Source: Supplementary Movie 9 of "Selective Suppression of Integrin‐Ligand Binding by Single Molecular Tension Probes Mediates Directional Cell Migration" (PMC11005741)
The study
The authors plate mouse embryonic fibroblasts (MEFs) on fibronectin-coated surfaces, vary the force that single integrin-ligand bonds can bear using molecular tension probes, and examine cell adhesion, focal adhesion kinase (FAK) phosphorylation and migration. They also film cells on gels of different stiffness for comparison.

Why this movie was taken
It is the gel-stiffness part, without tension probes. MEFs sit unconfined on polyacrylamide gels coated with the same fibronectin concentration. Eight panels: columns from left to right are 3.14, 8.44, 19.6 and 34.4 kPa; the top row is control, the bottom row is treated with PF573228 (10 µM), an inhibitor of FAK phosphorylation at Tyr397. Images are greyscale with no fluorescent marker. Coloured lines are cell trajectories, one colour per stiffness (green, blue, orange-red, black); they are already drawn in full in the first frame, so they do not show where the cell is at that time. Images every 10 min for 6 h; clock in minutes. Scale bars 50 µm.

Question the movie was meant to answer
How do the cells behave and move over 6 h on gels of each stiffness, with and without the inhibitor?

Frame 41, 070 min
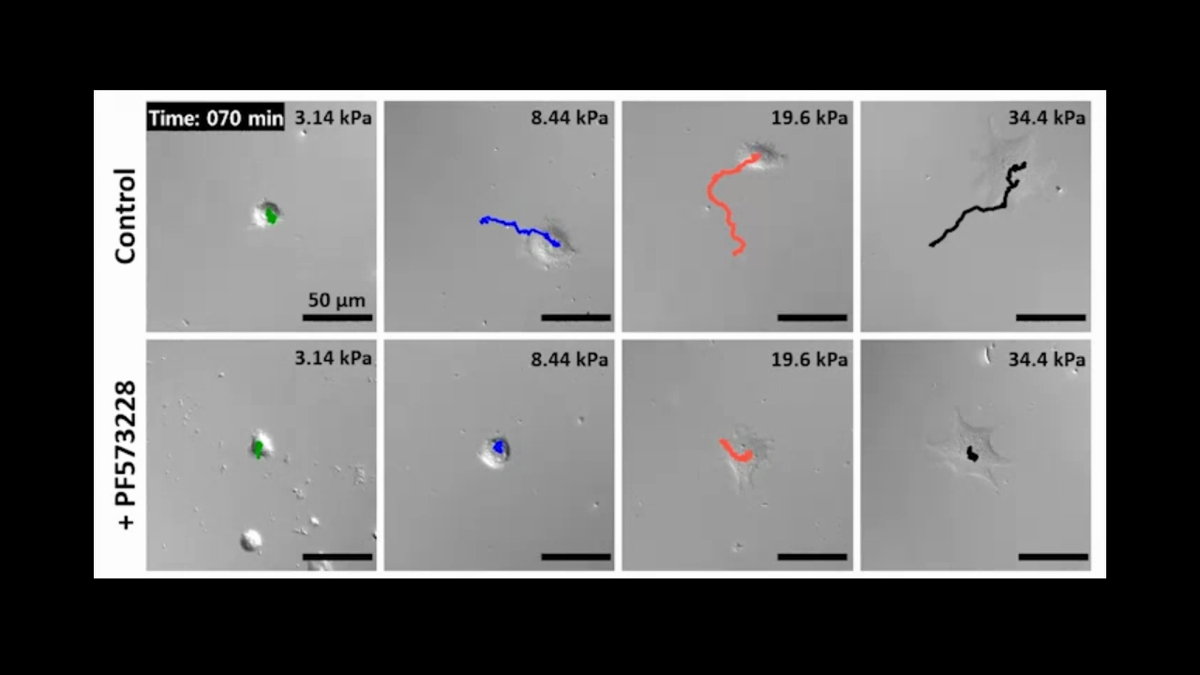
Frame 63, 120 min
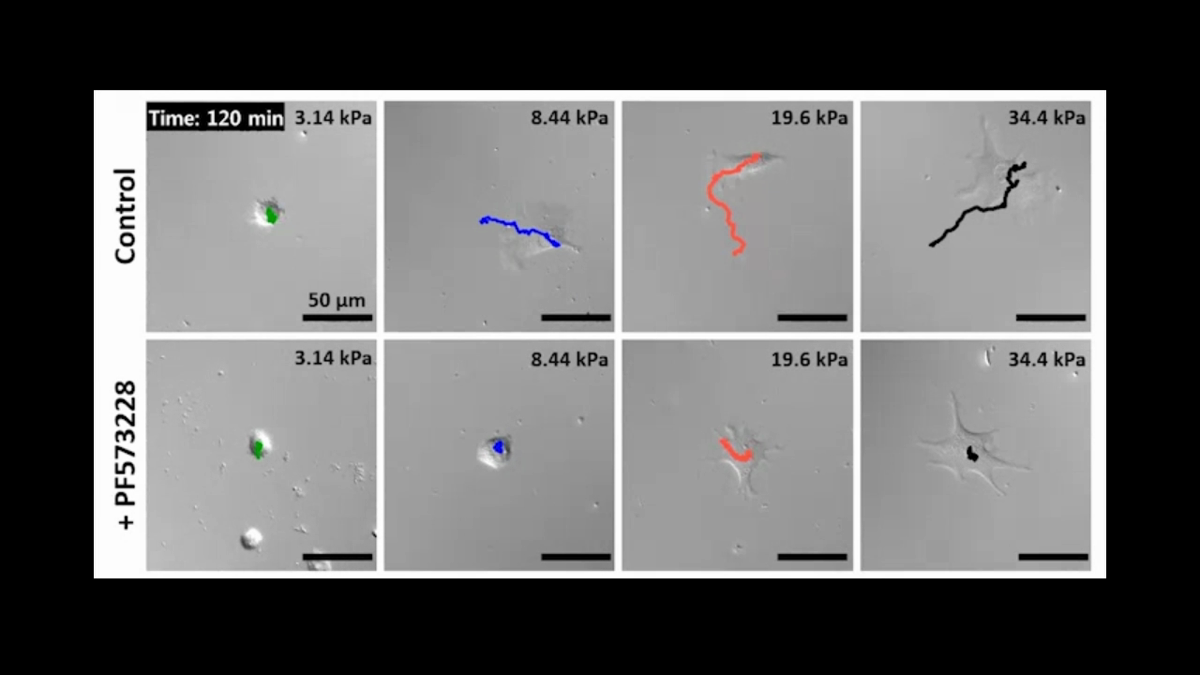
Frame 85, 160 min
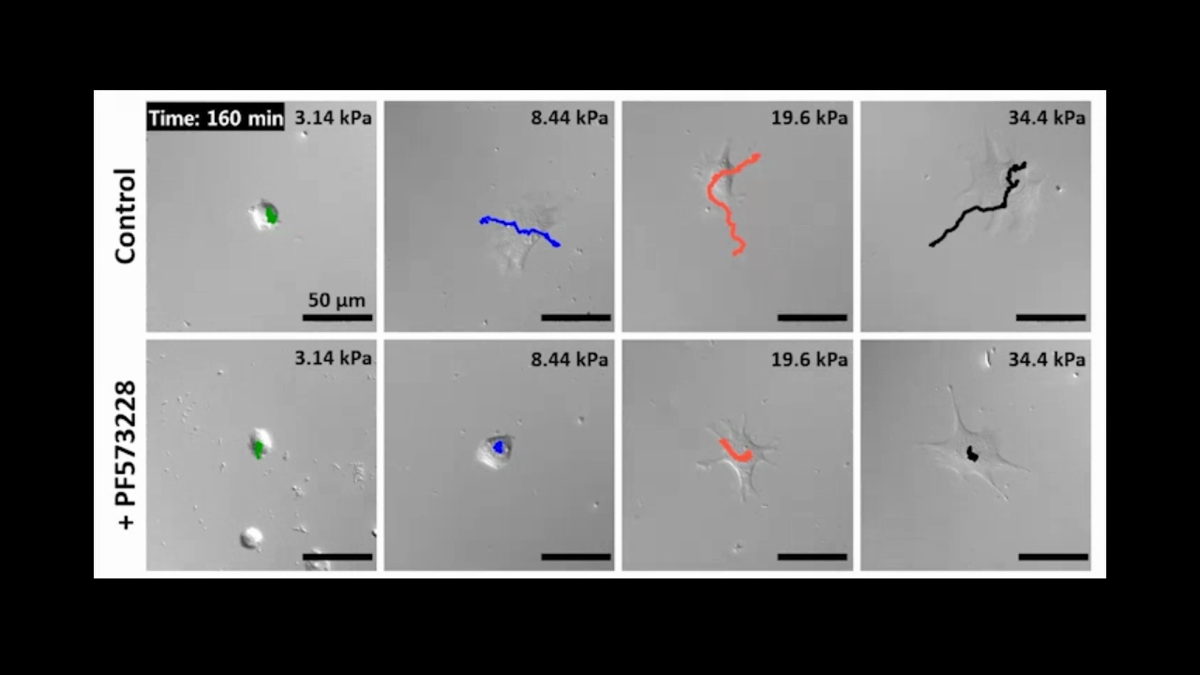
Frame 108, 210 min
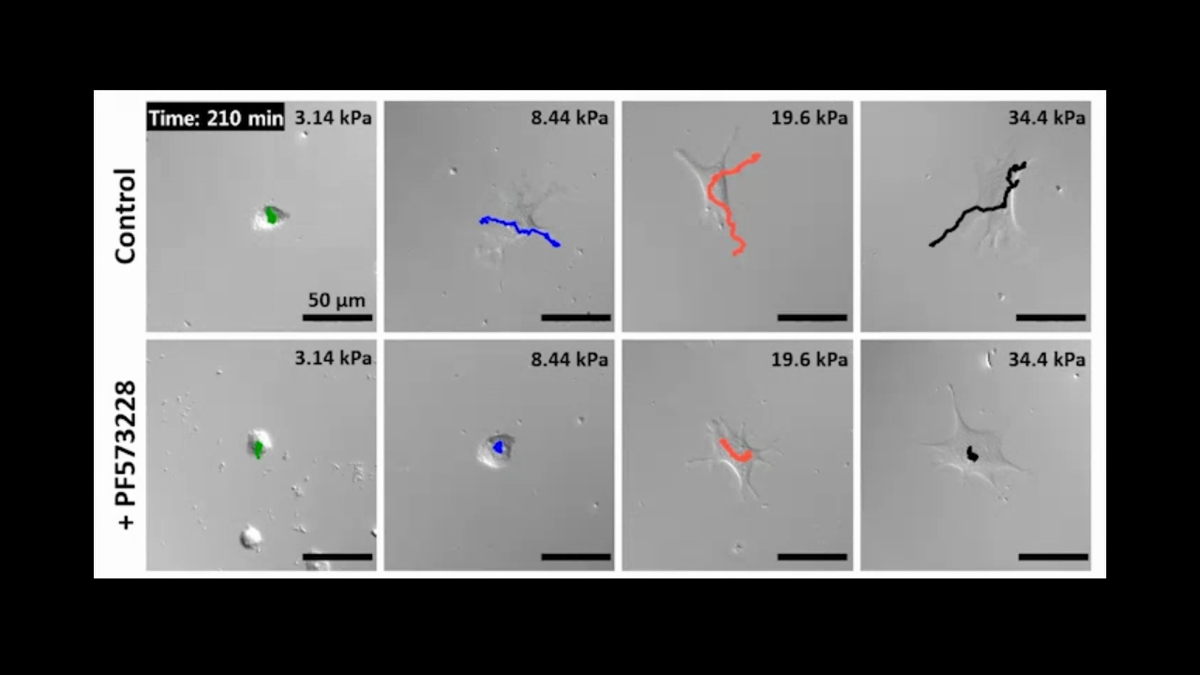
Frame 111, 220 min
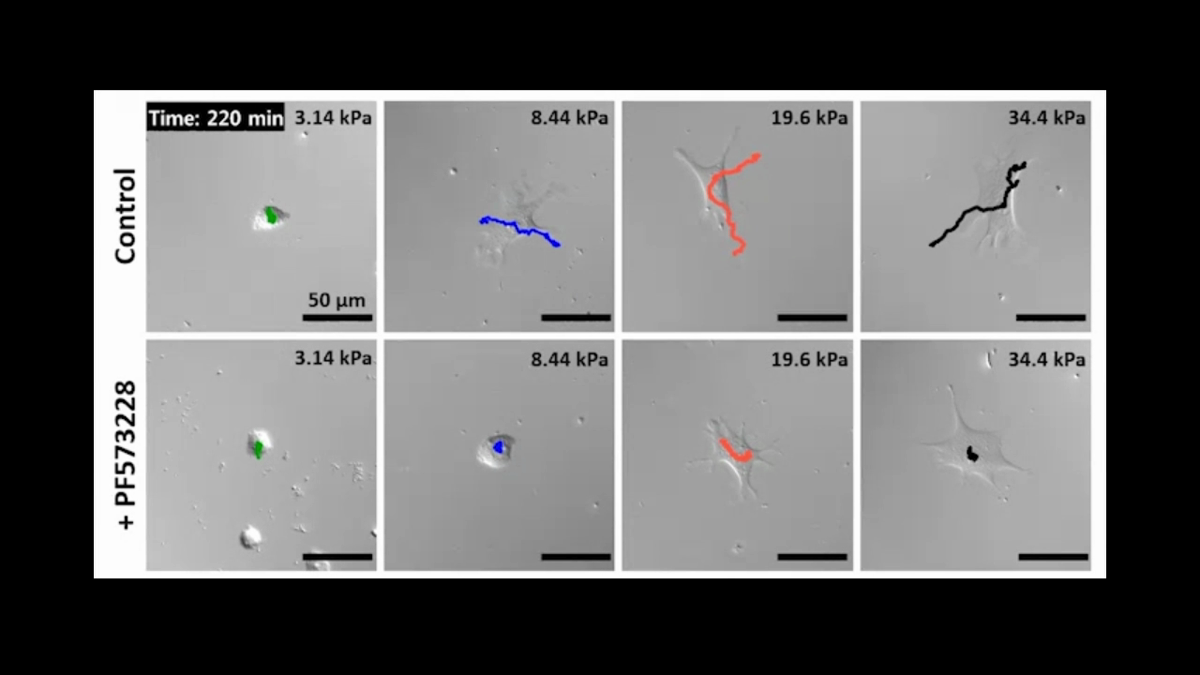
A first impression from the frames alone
FAK inhibitor strongly limits spreading at 8.44 kPa but not at 19.6 or 34.4 kPa. Seen: on 8.44 kPa the treated cell stays a tall body with a narrow rim and brief spurs for 6 h, while its control becomes a broad sheet by about 100 min. On the two stiffer gels the treated cells become wide, thin stars. If the inhibitor only blocked migration, spreading at 8.44 kPa should also survive. Inference: FAK activity may lower the stiffness a fibroblast needs to hold a spreading edge, and high stiffness may bypass it. This differs from a uniform loss of stiffness sensing. There is one cell per condition, and the 8.44 kPa control was already partly spread at time zero.

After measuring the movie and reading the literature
FAK-inhibited fibroblast fails to spread at 8.44 kPa
In the single example shown per condition, a fibroblast given a FAK inhibitor stayed compact on a medium-soft gel where its untreated partner flattened, while one inhibited cell on each of two stiffer gels flattened but barely moved; with one cell each, no change in the stiffness needed for spreading can be claimed.

Fibroblasts usually flatten more on stiffer ground. Here single cells sit on gels of four stiffnesses, with or without a drug that blocks focal adhesion kinase (FAK). The proposal was that the drug raises the stiffness a cell needs to spread. The tests for that (many cells, finer stiffness steps, doses, kinase-dead cells) cannot be run on this movie.

What is seen is one cell per condition. At 8.44 kPa the control becomes a broad sheet by about 100 min and ends near 1360 µm² (median after 200 min); the treated cell goes from 399 to 717 µm² and stays thick. The treated cells at 19.6 and 34.4 kPa reach about 1460 and 1605 µm². Treated-to-control ratios are 0.79, 0.53, 1.26 and 0.81 from soft to stiff; a looser outline gives 0.41, 1.23 and 0.84 for the upper three. So the visual contrast is real.

Several measurements weaken it. The treated 8.44 kPa cell was already smaller at time zero, and its growth, 1.8-fold, is close to the control's 2.1-fold in the tight outline, though not in the loose one (1.6 against 2.7). Stricter outlines shrink or reverse the difference, but they also lose thin sheets visible by eye. The treated cell keeps enlarging slowly.

The paper's other movies cannot repeat the gel test. On glass, 6 of 7 treated cells stay spread or elongated, and 1 of 7, on 56 pN probes, spreads and then rounds up. A compact treated cell can therefore occur without a soft support. In the paper's population data, treated area on glass is nearly flat across probe strengths (Fig. 4N). I favour a general, variable weakening of spreading (about 50%, inference), then an unrepresentative cell (24%), then a threshold shift (18%). The treated 19.6 kPa cell, no smaller than its control, speaks against the first.

Fig. 6H prints apparently the same cells, so the contrast is visible in the paper, but only migration is plotted for gels. Fibronectin coating is equal across stiffnesses.

The nearest opened paper, PMC8060400, shows stiffness-dependent force-FAK coupling in fibroblasts, and mutant FAK supporting spreading at 14 kPa. Kinase-dead fibroblasts are reported to spread but lack persistence (PMC5311912). In keratocytes with TGF-β1 the inhibitor removes stiffness-dependent shape even on stiff gels (PMC9177138), which opposes a shift. Only the shift itself would be new, and it remains untested.

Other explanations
1. True shift of the spreading threshold (about 18%). For: late ratios 0.79, 0.53, 1.26, 0.81 put the largest deficit at 8.44 kPa. On 14 kPa pillars, FAK-null cells expressing wild-type or mutant FAK, kinase-dead among them, spread more than FAK-null cells (PMC8060400), so spreading on stiff support may not need kinase activity. Against: 1 cell per condition; smaller start size; similar fold growth in the tight mask; one compact treated cell on glass; uniform loss rather than shift in another cell type.
2. An individual slow or unhealthy cell, or one selected for display (about 24%). For: single panels; tall body and fragments near its edge at the end. Against: it enlarges slowly for 6 h; the supplement reports that 10 µM did not raise apoptosis (Fig. S7 legend and main text), which does not exclude one sick cell.
3. Gel or ligand difference between panels (about 4%). Rhodamine-FN is equal across the four stiffnesses (Fig. S8), but the filmed gels themselves were not measured.
4. Later plating or start of filming than its control (about 4%). For: 399 vs 643 µm² at time zero. Against: still compact after 6 h, while the treated 19.6 kPa cell spread within about 70 min from a round start.

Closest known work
Nearest opened: PMC8060400 (passages). MEFs on fibronectin micropillars, 5 and 14 kPa, with PF-228; force and pY397-FAK are coupled on stiff, not soft; PF-228 leaves traction unchanged on both; FAK-null cells expressing wild-type or mutant FAK spread more than FAK-null cells at 14 kPa. Same: fibroblasts, fibronectin, FAK kinase, stiffness. Differs: no inhibitor spreading curve over stiffness in the passages read.
PMC9177138 (opened, passages): corneal keratocytes on 1 and 10 kPa gels and glass; with TGF-β1, PF-573228 removes stiffness-dependent shape on all, including stiff. Same: inhibitor and gels. Differs: collagen, 5 days, and a uniform loss rather than a shift.
PMC5311912 (opened, passages): says kinase-dead FAK fibroblasts have no spreading problem but defects in 2D polarity and persistence. Fits wide but immobile treated cells; no gel series.
PMC12431851 (opened, passages): FAK-paxillin durotaxis; cites Plotnikov 2012 (PMC3821979), which could not be opened and is untested.
PMC5536945 (abstract only): FAK inactivation impairs stiffness discrimination in B cells.
Left as new, if it were true: a shift in the stiffness at which inhibited fibroblasts spread. Not found in the ten searches of open titles and abstracts, which is a limited test.

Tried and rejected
Segmentation thresholds 9 and 13: 8.44 kPa ratio 0.74, then reversed; both lose thin sheets that are plainly visible, so not used, but reported. A check mask of the 3.14 kPa control: caught the label. Late start as sole cause: the treated 19.6 kPa cell spread from a round start. Frozen or repeated panel: the treated 8.44 kPa cell changes shape throughout. Drawn traces as motion data: movie and Fig. 6H disagree. Two other movies opened; neither uses gels. Ten searches: no direct precedent for a shifted threshold.

